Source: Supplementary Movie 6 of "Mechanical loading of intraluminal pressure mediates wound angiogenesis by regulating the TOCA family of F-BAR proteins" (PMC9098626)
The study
The authors injure blood vessels in living zebrafish, film what the endothelial cells do, and test how mechanical forces from blood flow affect them.

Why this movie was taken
It is one of two movies (5 and 6) of single intersegmental vessels (ISVs) in the trunk of larvae about 3 days old, cut in the middle by laser ablation, which usually removes one endothelial cell. One set of experiments cut arterial ISVs and another venous ISVs; this is probably the venous one, inferred from movie order and not confirmed. The line is probably Tg(fli1a:EGFP): grey/white signal is EGFP in endothelial cells. Single panel of confocal z-projections, probably lateral view with anterior to the left. The printed clock (h:min:s) runs from 00:00 to about 10:30, with about 43 distinct images, so roughly 15 min apart; clock zero may be the start of imaging rather than the injury. The yellow scale bar is probably 50 µm (as in the related figure; not confirmed).

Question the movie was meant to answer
After the vessel is cut, how does each of the two cut ends behave over time?

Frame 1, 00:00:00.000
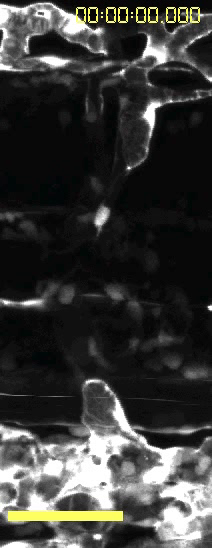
This intersegmental vessel is a single endothelial tube that runs between muscle segments, joining the dorsal longitudinal vessel along the back to the axial vessels below the notochord. Arterial ISVs carry blood dorsally from the aorta; venous ones drain it ventrally into the cardinal vein. If this one is venous, as is likely, the dorsal stump is upstream and takes pressure from arriving blood, while the ventral stump is downstream and relieved of flow, though possibly still exposed to some back pressure from the vein. The experiment asks whether these different mechanical settings alter the ability of endothelial cells to migrate and rebuild the tube.

The vessel is already severed: EGFP-positive endothelium forms two separate stumps, with a gap of roughly 90 µm if the bar is 50 µm. Both ends appear closed, and each keeps a wide, dimmer interior bounded by brighter endothelium, suggesting that lumens persist. The ventral stump is a smooth dome without obvious filopodia; the dorsal one narrows to a point, from which a faint strand leads toward a small, bright, isolated body. That body is probably a remnant of the injured endothelium, though another EGFP-expressing cell is possible. Neither end is clearly sprouting yet, and a still image cannot show whether blood enters either stump.

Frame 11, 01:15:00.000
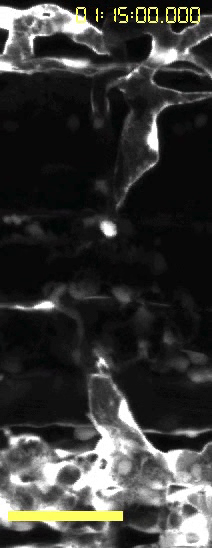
The dorsal stump is already lengthening. Its blunt end is drawn out into a taper along the faint strand, advancing about 16 µm if the bar is 50 µm, and the bright endothelial cell body in its wall has shifted ventrally too. This suggests cells migrating or stretching into the gap, probably by actin-driven protrusion at the tip, though a pre-existing cell process could simply be thickening. The isolated body is not inert: at 0:30-0:45 it holds out a short process toward the advancing taper, then withdraws it and rounds up by 1:15. A dying remnant can also change shape, but a live fragment or cell is now at least as likely.

The ventral stump stays smooth and wide until 1:00, although its dome has flattened by 0:30. By 1:15 it carries a small, irregular bright structure, either a first protrusion or another cell or debris arriving there. A faint process also now runs from the cell at the horizontal myoseptum toward this stump. That cell is probably a parachordal lymphatic endothelial cell, a type that occupies the myoseptum at this age [PMC9042226].

If the dorsal end is upstream, arriving pressure has not prevented its early extension, but flow is not visible and one hour is too short to rank the ends.

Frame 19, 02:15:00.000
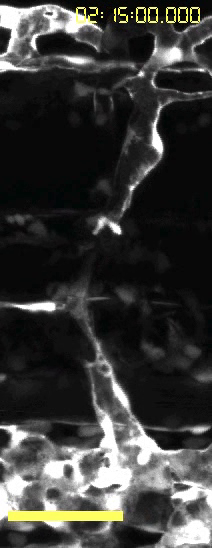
The ventral stump has now become an active sprout. Its flat end sharpens by 1:30, and a slender, irregular process climbs about 20-25 µm (if the bar is 50 µm) to the horizontal myoseptum by 2:00. By 2:15 fainter EGFP reaches further dorsally, though some may belong to the cell at the myoseptum. That cell's earlier process had largely withdrawn before the sprout arrived, so the new bridge probably grew mainly from the stump. The stump narrows as its wall cells elongate, and a bright cell at its base stretches dorsally, perhaps supplying more endothelium. A small ring-like pocket at the sprout's base could be lumen or a vacuole.

The dorsal stump gains only about 5 µm, but that brings its tip up against the isolated body: by 1:30 the body has unfolded into a fork, and from about 1:45 one arm appears to touch the stump, with the link brightening by 2:15. Projection could make close neighbours look joined. A dying remnant is now unlikely; a live endothelial fragment fits better than a phagocyte, because the body stays in place and makes contact.

The ventral end now leads; if it is downstream, lower pressure might permit faster migration, but one vessel cannot show that.

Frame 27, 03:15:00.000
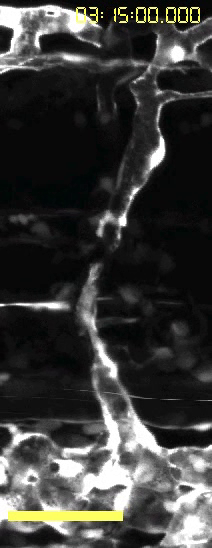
The two ends are now closing on each other, mostly by consolidating what they had already extended. The ventral sprout's faint, broad leading process draws back slightly by 2:30, then thickens and brightens into a defined column past the myoseptum, whose tip gains only a few µm. Behind it, a bright endothelial cell body in the stump wall moves dorsally by about 15 µm (if the bar is 50 µm). This looks like a leading process being backed by cell mass, probably pulled forward by actomyosin. A dim, lumen-like interior persists below that cell, while the column appears solid or too narrow to resolve.

Dorsally, the forked body's link to the stump becomes as bright as the body itself by 2:30-2:45, and its prongs point ventrally, the posterior one lengthening by 3:00. It behaves like live endothelium, perhaps a surviving fragment reclaimed as the tip. The cell body in the dorsal wall also moves, about 6 µm ventrally, so both stumps are shifting cell mass toward the gap, the ventral one more than twice as far. Less than 10 µm still separates the tips, with no clear contact.

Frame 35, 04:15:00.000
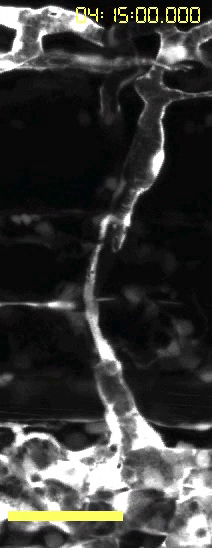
The two cut ends have just met, or come within a thin, dim link of each other, though there is not yet an open tube. After barely moving until 3:30, the ventral sprout sends out a thin process by 3:45 that crosses the remaining gap. By 4:15 it reaches the anterior prong of the dorsal stump, although projection could make close neighbours look joined. The ventral end therefore covered most of this last gap. In other zebrafish vessels, such contacts are stabilised by VE-cadherin junctions, which this label cannot show. The other dorsal prong remains a short, looped end; from about 3:30-4:00 a very faint pocket or sheet lies between it and the posterior face of the bridge. That could be a thin-walled outpocketing of the dorsal lumen, but it is too weak to be sure.

The sprout slims and straightens as it reaches across, perhaps stretched under tension, after briefly broadening toward the cell at the myoseptum. The bright cell body behind it moves about 5 µm dorsally, and a dim, lumen-like space ends in a rounded front just below. In the dorsal stump, the wide part of the lumen bulges further ventrally and its wall cell shifts the same way; pressure may be inflating it, but flow is not visible. The bridge itself still looks solid between the two lumens.

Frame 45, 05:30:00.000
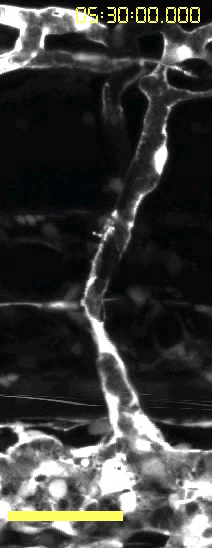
A lumen has now opened alongside the bridge, turning most of it from a thin cord into a tube. Until 5:15 the bridge stays narrow and mostly solid, with the same very faint pocket along its posterior face below the looped dorsal prong. By 5:30 endothelium forms two thin walls around a dim space that occupies this pocket's position and continues just past the myoseptum. The space ends about 30 µm (if the bar is 50 µm) beyond the looped prong, but only about 15 µm beyond the faint pocket. So the tube may have been prepared by slow extension of a thin-walled dorsal lumen before the final fast step. Pressure-driven inflation, as in the inverse blebbing described in other zebrafish vessels [PMC11841990], would explain that step and suit an upstream dorsal stump. Wrapping of the cavity by sprout cells or local vacuole fusion are alternatives, and flow is not visible.

The first contact may not have been the lasting one: the anterior prong turns beaded and spiky from 4:45, perhaps fragmenting or remodelling. The looped prong is now part of the posterior wall, so it was probably the lumen-bearing tip.

The ventral lumen advances only a few µm, and the bright cell body ahead of it appears to be a plug of about 15 µm between the two lumens.

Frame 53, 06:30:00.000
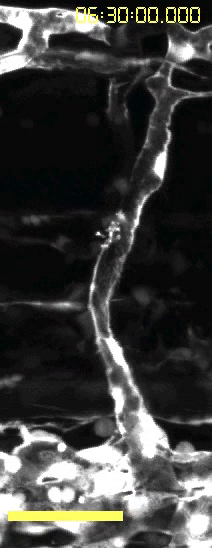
The last barrier in the tube is thinning, but it has probably not fully opened. The dorsal lumen ends at the bright cell body until 6:15. By 6:30 that body lies flat along the posterior wall, with a narrow dim passage beside it on the anterior side. This suggests the plug cell is being reshaped into lining, perhaps as pressure widens a path between junctions or through the cell itself. A thin bright line still crosses the tube where the rounded end of the dorsal lumen meets this passage, most simply a remaining cell edge or membrane, and flow remains invisible.

The cell body also reverses its dorsal climb, dropping about 5 µm ventrally between 6:15 and 6:30 (if the bar is 50 µm), as if pushed by the advancing dorsal lumen, though active migration is possible. The ventral lumen becomes narrower and mottled rather than inflating.

At the myoseptum the kinked tube becomes a smooth, more even curve, probably through pressure and wall tension. The beaded former prong stays beside it without regrowing, consistent with pruning or fragmentation.

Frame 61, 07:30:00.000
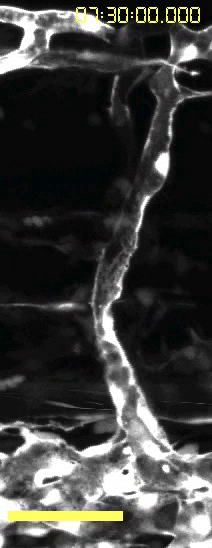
The reconnected vessel is still remodelling and has not settled into an even tube. By 6:45 the former plug cell's bright body has shifted about 10 µm dorsally (if the bar is 50 µm) and again fills most of the tube's width. It stops roughly 10 µm short of the myoseptum and stays near there, although bright wall extends further dorsally from it by 7:30. This weakens my idea that dorsal lumen pressure was steadily pushing it ventrally. Active migration against flow, as venous ISV endothelium does in zebrafish embryos [PMC6294260], or recoil after a pressure drop could explain the reversal. The smooth curve kinks again, leaving only a thin dim passage beside the cell by 7:30, so lumen continuity remains unproven.

Dorsal to this cell, the new tube wall turns rough and mottled, perhaps from partial deflation or junction rearrangement. Ventrally, rounded dark pockets fill the widened interior, perhaps lumen compartments or unlabelled blood cells. The cell at the vessel's base thins along the posterior wall, leaving a broader, dimmer mouth toward the axial vessel.

The beaded prong disappears between 6:45 and 7:00, leaving only a faint haze, which supports fragmentation and clearance of a failed connection, although no phagocyte is visible.

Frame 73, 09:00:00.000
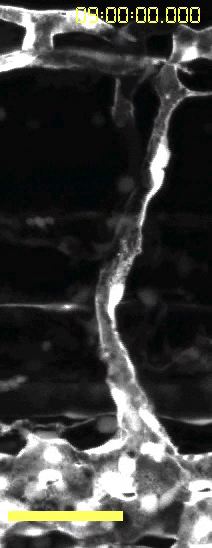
An endothelial cell in the dorsal wall is probably dividing while the repaired part becomes a smoother tube. Its bright body is about 10 µm long at 8:15 (if the bar is 50 µm), then swells into the lumen and reaches about 20 µm by 8:45, with a bright area about 1.6 times larger. By 9:00 a notch partly separates it into two lobes. A mitotic cell with a cleavage furrow would look like this; two overlapping cells sliding apart is the main alternative, since chromosomes are not labelled. The tube narrows by about a quarter above the body and loses its bulge below it, but much of the lost lumen is simply occupied by the swollen cell, so a fall in pressure need not be invoked.

The former plug cell first extends brightly along the posterior wall toward the myoseptum by 8:00. After 8:30 its body follows by roughly 10 µm or slightly more and spans the myoseptum by 9:00. Extension first and body later supports active migration over simple recoil. As the cell leaves, the kink relaxes and the rounded ventral pockets give way to a more even, dim passage between thin walls, consistent with merging compartments. The mottled stretch just dorsal of it narrows too, so an open lumen along the whole vessel is still unproven.

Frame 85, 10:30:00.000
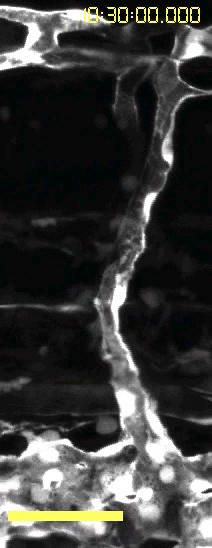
The repaired vessel appears to be reopening along its dorsal half, where a wall cell has most likely just divided. The notched body resolves by 9:15 into two, with a bright line across the tube between them like a late cleavage furrow or new cell border; together they are about as large as the single body before it swelled. One stays dorsal while the other moves ventrally, until they lie about 20 µm apart (if the bar is 50 µm). Two overlapping cells sliding apart remain possible, because chromosomes are not labelled. In embryonic zebrafish venous ISVs, some endothelial cells also divide as they move up against the flow [PMC6294260].

The line fades after 9:30, the dorsal body briefly spans the tube at 9:45, and by 10:30 a dim interior runs beside both cells, so most of the dorsal obstruction was temporary. The former plug cell stays at the myoseptum with a dim passage beside it. Below, a dim channel reaches the axial vessel, where changing dark pockets are probably passing or lodged blood cells.

The cut ends have thus rebuilt an apparently continuous vessel: the ventral one supplied most of the cellular bridge, and the dorsal one probably most of its lumen. Without visible flow, perfusion and the role of pressure remain inferred.

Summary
An intersegmental vessel is an endothelial tube linking dorsal and ventral trunk vessels. After it is cut, endothelial cells must close the stumps, bridge the gap, join and hollow out a new tube. At 0:00 two closed, lumen-bearing stumps lie about 90 µm apart (if the bar is 50 µm). The dorsal stump tapers ventrally by 1:15. The ventral stump stays blunt, then sprouts across the myoseptum by 2:15, while an isolated EGFP-positive body touches the dorsal tip by about 1:45 and is firmly joined by 2:45. The ends meet at about 4:15. By 5:30 a lumen, probably dorsal in origin, lies within the bridge and stops at a bright plug cell. That cell flattens by 6:30, though a thin line still crosses the tube, and then moves dorsally in two bouts, reaching the myoseptum by 9:00. The failed anterior prong disappears by 7:00. A dorsal wall cell swells from 8:30 and becomes two bodies by 9:15, most likely by division, temporarily filling the lumen. A dim interior reappears along most of the tube by 10:30. The vessel looks continuous, but neither perfusion nor a fully open lumen is shown.

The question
Partly answered. Both ends elongate, but differently. The dorsal end starts first (0:00-1:15), then slows, covering about 30 µm including the reclaimed body. The ventral end starts later, sprouts fast (1:15-2:15), crosses the final gap (3:45-4:15) and covers about 60 µm. The dorsal end probably supplies most of the new lumen (by 5:30). In the companion movie of another cut ISV (Movie 5) the balance is reversed: the dorsal end covers about 50 µm and the ventral end little more than 10 µm. If that vessel is arterial and this one venous, the downstream end leads in both, which fits the idea that pressure restrains the upstream end. Later work describes upstream injured branches as dilated and slowed by pressure [PMC12304211]. However, the upstream end was not blocked, vessel identity is inferred, flow and pressure are invisible, and these are single vessels.

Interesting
1. The isolated body reaches toward the stump (0:30-0:45), unfolds, then joins the dorsal tip (from about 1:45). A surviving endothelial fragment may be salvaged as a ready-made tip. I am moderately confident; a phagocyte is less likely. Photoconverting the body, with nuclear and macrophage markers, would test this.

2. A walled lumen appears in the bridge within one 15-minute interval (5:15-5:30), ending about 30 µm beyond the previous dorsal tip. A very faint pocket already lay along half of that path from about 4:00, so a thin-walled lumen may have crept ahead before a shorter, fast step. I am confident of the sudden walls, less so of the pocket, and the role of pressure is a guess. Filming every minute with a membrane marker and a blood tracer, then stopping the heart, would separate inflation from vacuole fusion.

3. The plug cell drops ventrally as it flattens (6:30), jumps about 10 µm dorsally (6:45), then extends along the wall and moves again after 8:30. It may respond to changing pressure or migrate against restored flow, as endothelium does in embryonic venous ISVs [PMC6294260]. The movements are clear, but their cause is a guess. Nuclear and junction reporters, with flow tracked in the same vessel, would test this.

